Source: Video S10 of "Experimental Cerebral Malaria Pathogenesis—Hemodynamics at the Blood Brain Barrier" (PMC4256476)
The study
The authors image small vessels of the brain cortex in living, anaesthetised young CBA/CaJ mice through a craniotomy. They compare mice infected with Plasmodium berghei ANKA, which develop experimental cerebral malaria, with mice infected with P. yoelii 17XL, which reach very high parasite loads without neurological signs, and with uninfected mice.

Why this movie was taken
It is one of a set in which one white blood cell type at a time is labelled. This mouse has P. berghei ANKA infection and was filmed once it showed neurological signs (day 6-8). Green (false-coloured) is an eFluor 450 antibody against GR-1, injected into the blood to label the surface of neutrophils. Red is Evans blue, which fills the vessel lumen; unlabelled blood cells appear as dark shapes or streaks. The vessel of interest is a cortical postcapillary venule. Single-panel confocal view, 50 frames, printed clock from 0 to 79.87 s (about 1.6 s apart). Scale bar 20 µm.

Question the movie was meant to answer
Are neutrophils present in these vessels during cerebral malaria, and if so, where are they and how do they behave over time?

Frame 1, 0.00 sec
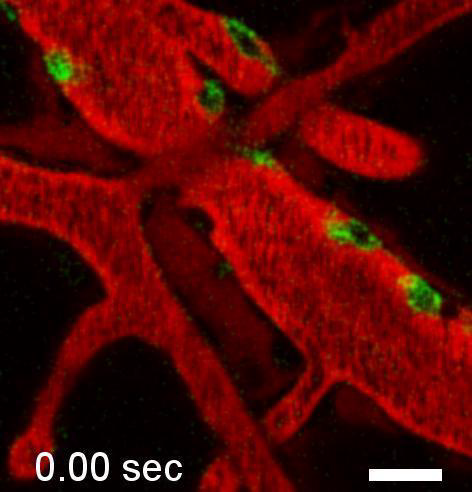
The cortical postcapillary venule drains blood from capillaries through a tube of blood-brain-barrier endothelium. In healthy brain this endothelium displays few adhesion molecules, so leukocytes mostly pass by. In inflammation elsewhere, selectins let neutrophils roll, and integrins binding endothelial ICAM-1 then arrest them. The movie asks whether neutrophils do this in a mouse already showing neurological signs of P. berghei ANKA infection.

At least six GR-1-labelled cells are present, all at the vessel margin and none clearly in midstream. Several show a surface rim around a dark interior, as expected for an antibody that stays outside the cell. At roughly 10-20 µm long, they occupy only the edge of a lumen about 35-45 µm wide, leaving a broad channel for blood. Fine dark streaks in the Evans blue are probably blood cells moving during the scan, so the venule seems perfused rather than plugged. The dye ends sharply at the walls, with no obvious leak here. An unlabelled round body about 8 µm across also indents the lumen, next to the crossing vessel on the wall opposite the elongated and round labelled cells; it may be a GR-1-negative leukocyte.

Some labelled cells are flattened along the endothelium, suggesting adhesion, but one frame cannot separate arrest from rolling or crawling. Identity is uncertain: GR-1 antibody also marks inflammatory monocytes, and in another imaging study of this disease the adherent myeloid cells were mostly Ly6C-positive, with no stationary Ly6G-positive neutrophils (PMC4102563).

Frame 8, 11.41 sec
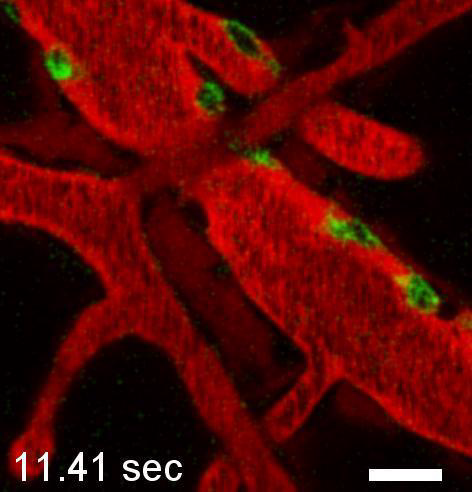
The GR-1-labelled cells stay bound to the venular endothelium while blood keeps moving past, so they are adherent rather than rolling. After 11.4 s no labelled cell body has moved more than about 1 µm. Even slow rolling at 1-2 µm/s, as on selectin and ICAM-1 surfaces (PMC5098908), would have carried a cell about its own length. The fine dark streaks in the Evans blue are renewed in every frame, supporting continued perfusion, so shear is acting on these cells and their bonds are resisting it. Integrin binding to endothelial ICAM-1 is the probable anchor, though the movie does not show the molecules.

The round cell has nonetheless shifted by nearly 1 µm along its wall toward the vessel crossing, and it points a small projection that way, while the opposite wall has moved less than 0.1 µm. This could be the start of slow crawling, but the distance is still close to the limit of detection.

The unlabelled body beside the crossing moves more clearly, by about 2 µm toward the crossing, and the layer of Evans blue beyond it thins. A crawling GR-1-negative leukocyte would do this; a change of focus on the curved wall could too. No labelled cell clearly joins or detaches.

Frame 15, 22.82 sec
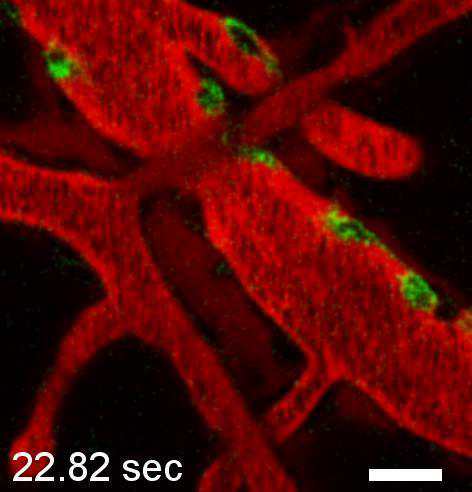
The GR-1-labelled cells remain attached, but two now seem to creep slowly along the endothelium toward the vessel crossing. By 22.8 s the round cell has moved about 1.3 µm and its elongated neighbour about 1-1.5 µm, while the opposite venule wall and the fork stay within about 0.1 µm. Whole-tissue drift therefore does not explain it. Rolling is excluded, and so is brisk crawling: neutrophils crawling at about 10 µm/min, as in some inflamed venules elsewhere, would have moved nearly 4 µm. A rate near 3-4 µm/min fits better, though a slight focus drift across a tilted cell could add to it. Two-way balance is needed for such movement: integrin bonds must release at the rear as new ones form in front, without losing the cell to the flow.

The projection on the round cell is blunter now, so it has not grown into a steady protrusion.

Just beyond the round cell, a small unlabelled dark bulge indents the Evans blue column and looks slightly larger. It may be an adherent GR-1-negative leukocyte or an endothelial cell body. The unlabelled body beside the crossing has moved about 3 µm from its first position, and its indentation is flattening. Red-cell streaks keep changing across the open lumen, so the attached cells narrow the venule locally without visibly stopping its flow.

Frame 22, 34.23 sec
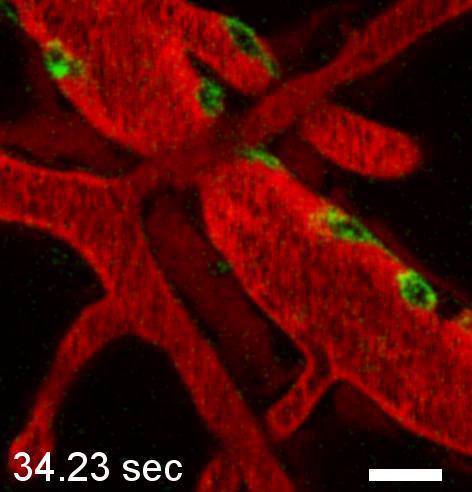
The elongated GR-1-labelled cell is probably crawling slowly, because both its ends have moved the same way along the endothelium. By 34 s its front has advanced about 3 µm toward the vessel crossing as a faint labelled fringe, the bulk of its label has followed by about 2-2.5 µm, and the rear of its body has drawn in by about 2 µm, leaving a thin tail against the wall. A leading membrane sheet and a trailing tail are the usual form of a leukocyte crawling on integrins. The round cell behind it has moved about 1.7 µm in the same direction, while the opposite wall and the fork have moved about 0.1 µm or less.

Focus drift may still contribute: the round cell's interior looks darker and its rim sharper, and the label nearest the crossing is slightly weaker. It would not easily shift both ends of one cell along the wall together, however.

The bulge beside the round cell keeps its place. The wall where the unlabelled body sat beside the crossing is now almost smooth on its lumen side, so that body has probably moved on or left the focal plane. Red-cell streaks keep changing in the lumen and in the small side branch, so adhesion persists in perfused vessels, with no visible detachment or exit into tissue by labelled cells.

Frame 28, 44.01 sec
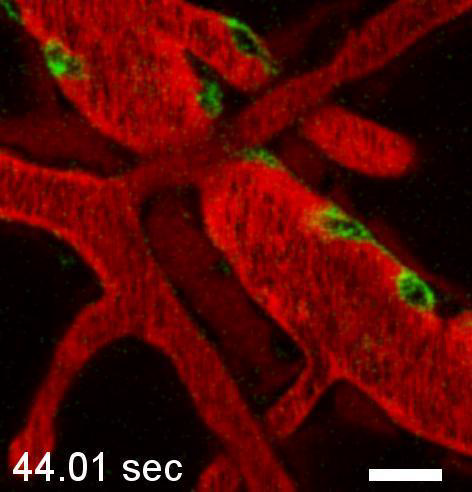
The elongated GR-1-labelled cell has now slowed after its advance, while the round cell behind it keeps creeping. The elongated cell's fringe reaches only about 0.5 µm further toward the crossing than 10 s ago, leaving it some 2-3.5 µm from its starting site. The round cell is about 2 µm from its own start, an average near 2.7 µm/min, and the opposite wall still shows no comparable shift. Both cells remain firmly attached, so this is movement along the endothelium rather than rolling, with the thin tail still lying along the wall between them.

The cell wedged at the vessel fork looks narrower and more ragged but keeps its place. The cell on the far wall beyond the crossing shows more of its second, dimmer lobe, and its brighter rim has shifted by about 1.5 µm along the wall, in the same sense along the venule as the other two. Membrane remodelling would fit, but the nearby vessel end also looks slightly shorter, so a small focus change may explain part of this.

Streaks still change in every perfused vessel, but they run mostly in one direction whatever the vessel's course, so they support moving blood without revealing its speed. Slowed flow, which would ease adhesion, cannot be excluded.

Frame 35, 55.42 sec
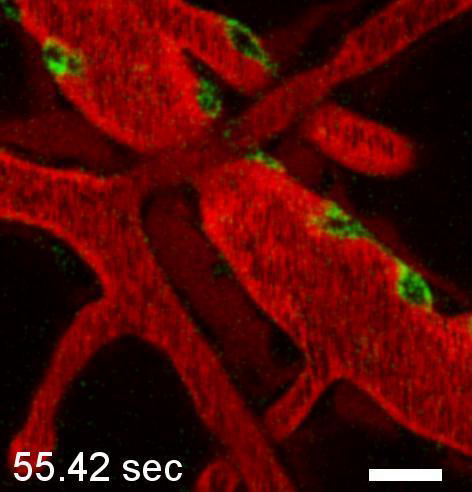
The GR-1-labelled cells remain attached to the venular endothelium through 55 s, and the round cell continues to creep. It moves about another 0.6 µm toward its neighbour in this interval, close to its earlier rate, and the end facing that way sharpens: its blunt outline becomes a brighter point meeting the thin labelled tail along the wall. An actin-driven protrusion at the front of a slowly crawling cell would fit, since the point faces the direction of travel. The same tip sharpened and blunted earlier, however, so a brief membrane fluctuation or slight focus shift could also produce it.

The elongated cell keeps its fringe without advancing, so the two cells are not moving in step now: the follower closes slightly on the leader. That is hard to explain by the tissue sliding as a whole.

The cell at the fork looks more compact again, so its earlier raggedness did not become spreading or detachment. The unlabelled bulge behind the round cell persists, though its indentation looks shallower. Changing streaks still support perfusion, and no labelled cell is seen rolling in or leaving, so the number of attached cells is stable on this timescale.

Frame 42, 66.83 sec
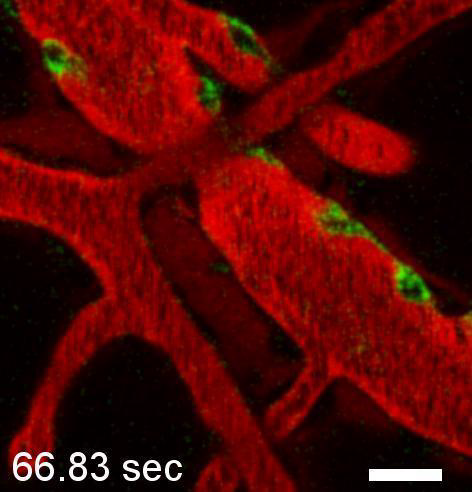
The round GR-1-labelled cell keeps creeping along the venular endothelium toward its stationary-looking neighbour. By 66.8 s it lies about 3 µm from its starting site, an average near 2.7 µm/min. The nearby branch point has moved by little more than half a micrometre and the opposite venule wall hardly at all, so tissue movement accounts for only a small part. Some upward focus or tissue shift is present, because the short neighbouring vessel segment has moved by about 0.8 µm.

The round cell's pointed end stays recognisable through the whole interval and faces the direction of travel, close to the thin labelled tail of the elongated cell. This persistence favours a real protrusion or drawn-out attachment over a passing membrane flicker. Whether the strand belongs to one cell or bridges both is not resolved.

The cell at the fork and the two-lobed cell beyond the crossing vary only slightly. The unlabelled bulge behind the round cell is now broad and shallow as the gap left by the cell widens. On the opposite wall, a small pocket of Evans blue has opened near where the unlabelled body first sat. Dye filling a space vacated by a leukocyte would explain it, as would a small side vessel coming into focus. Streaks keep changing in the lumen, consistent with blood still passing.

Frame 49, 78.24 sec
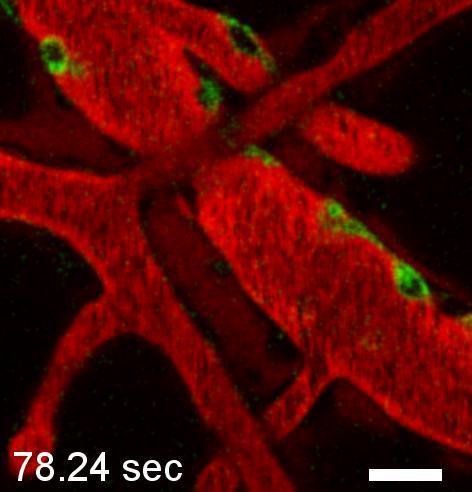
The GR-1-labelled cells reach 78 s still bound to the venular endothelium, but they are not all immobile. The round cell is now about 3-3.5 µm from its starting site, a net rate near 2.5 µm/min, and the elongated cell lies some 1.5-4 µm from its own, depending on whether its thin tail is counted. Both have moved toward the vessel crossing. The opposite wall has stayed within about 0.1 µm and other nearby landmarks within about 1 µm, so slow crawling is the likeliest cause for the round cell. The fork cell holds within about 1 µm, so crawling is not shared by every cell. None is seen rolling, detaching or leaving for the tissue.

The two-lobed cell shows a cleaner rim and a smaller dim lobe. The elongated cell shows a small rounded knob against the wall and covers less area than at mid-movie. Membrane remodelling is possible, but focus drift could explain much of these outline changes, since the neighbouring vessel segment has also changed in position. The strand between the elongated and round cells is thin and faint, so the two may touch or only lie close together.

Streaks still change in the lumen. GR-1-positive leukocytes are thus present as firmly attached, slowly moving cells at the edge of a perfused venule; whether they impair flow or the barrier is not shown here.

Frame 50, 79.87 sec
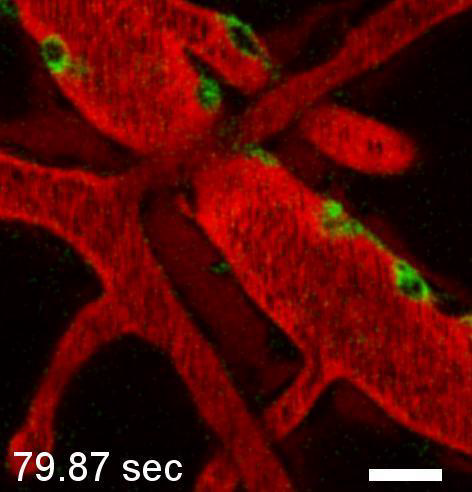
The GR-1-labelled cells finish the movie still attached to the venular endothelium. In the last 1.6 s none changes wall site, as expected: at the round cell's creeping rate it would move less than 0.1 µm. The elongated cell's knob now looks filled rather than ring-shaped, and the round cell shows a second small dark pocket near its pointed end. Such changes between single frames are no larger than earlier flicker, so they do not establish a new protrusion. The strand between these two cells is near the limit of detection, leaving open whether they touch.

Small dark profiles in the short neighbouring vessel segment occupy a new position, consistent with unlabelled blood cells still passing. Over 80 s, GR-1-positive leukocytes, either neutrophils or Ly6C-bearing monocytes, are therefore present as wall-bound cells in a perfused venule, with at least the round one probably crawling slowly. Inflamed endothelium holding them through integrins is the probable cause, but this movie alone cannot show whether they contribute to the neurological signs.

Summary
Inflamed venular endothelium can hold white cells against flowing blood, typically through selectin-supported rolling followed by integrin arrest. At 0 s, six clear GR-1-labelled cells already sit on the wall of the Evans blue-filled venule and its joining limb, with label also at two field edges. All six persist to 79.87 s, with no visible rolling, detachment or exit into tissue.

Adhesion is firm but not motionless. The round cell shifts steadily by about 3-3.5 µm along its wall toward the vessel crossing, near 2.5 µm/min. Its elongated neighbour moves about 2-3.5 µm the same way, mostly in the first 44 s, and then stops. The opposite wall moves 0.1 µm or less and other nearby landmarks less than 1 µm, so tissue drift explains little of this; slow crawling is likely, with a contribution from focus drift. Outlines also change, most clearly in the two-lobed cell. An unlabelled body beside the crossing leaves its first position over the same time. The wide lumen stays open. Changing dark texture fits perfusion but gives no flow speed.

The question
GR-1-labelled cells are present at the endothelial wall of the venule and its joining limb. They remain attached for 80 s, which excludes ordinary rolling, and at least one, probably two, creep slowly while the fork cell stays within about 1 µm. Presence, location and behaviour are therefore fairly clear: firm adhesion with slow crawling by some cells. Identity is not. GR-1 antibody also marks inflammatory monocytes; in another imaging study of P. berghei ANKA-infected mice with neurological signs, most adherent myeloid cells were Ly6C-positive and no stationary Ly6G-positive neutrophils were seen (PMC4102563). Depleting GR-1-bearing cells or CCR2-positive monocytes, but not Ly6G-positive neutrophils, prevented the disease in a related model (PMC4401438). In the study's companion P. yoelii movie, GR-1-labelled cells also sit at a venule wall, so adhesion alone does not mark cerebral malaria. One mouse cannot show harm to flow or barrier.

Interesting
First, the elongated and round cells move in the same direction, and the two-lobed cell beyond the crossing shifts about 1.5-2 µm in the same sense along the venule. They stop at different times, which argues against wall sliding. They could share a flow or chemical cue; the way the limbs join suggests this direction is downstream, but that is a guess. I am confident in the round cell's displacement, less in the others. Longer z-stacks with labelled endothelium and measured flow, plus Mac-1 or LFA-1 blockade, would test this.

Second, unlabelled bodies also change. The one beside the crossing shifts about 3 µm in the first 23 s and about 5 µm by 44 s, after which its outline merges with the wall and a pocket of Evans blue opens near its old site. The one beside the round cell first enlarges, then becomes broad and shallow. Crawling GR-1-negative leukocytes, endothelial bulges or altered focus could each do this. Combined CD45, monocyte, T-cell and endothelial labels would distinguish these.

Third, clear labelled cells occupy the wide venule and its joining limb, but not the narrower in-focus vessels. Local adhesion-molecule expression or lower shear could explain this. Confidence is low from one field. Counts across many vessels, with ICAM-1 staining and flow measurements, would test it.

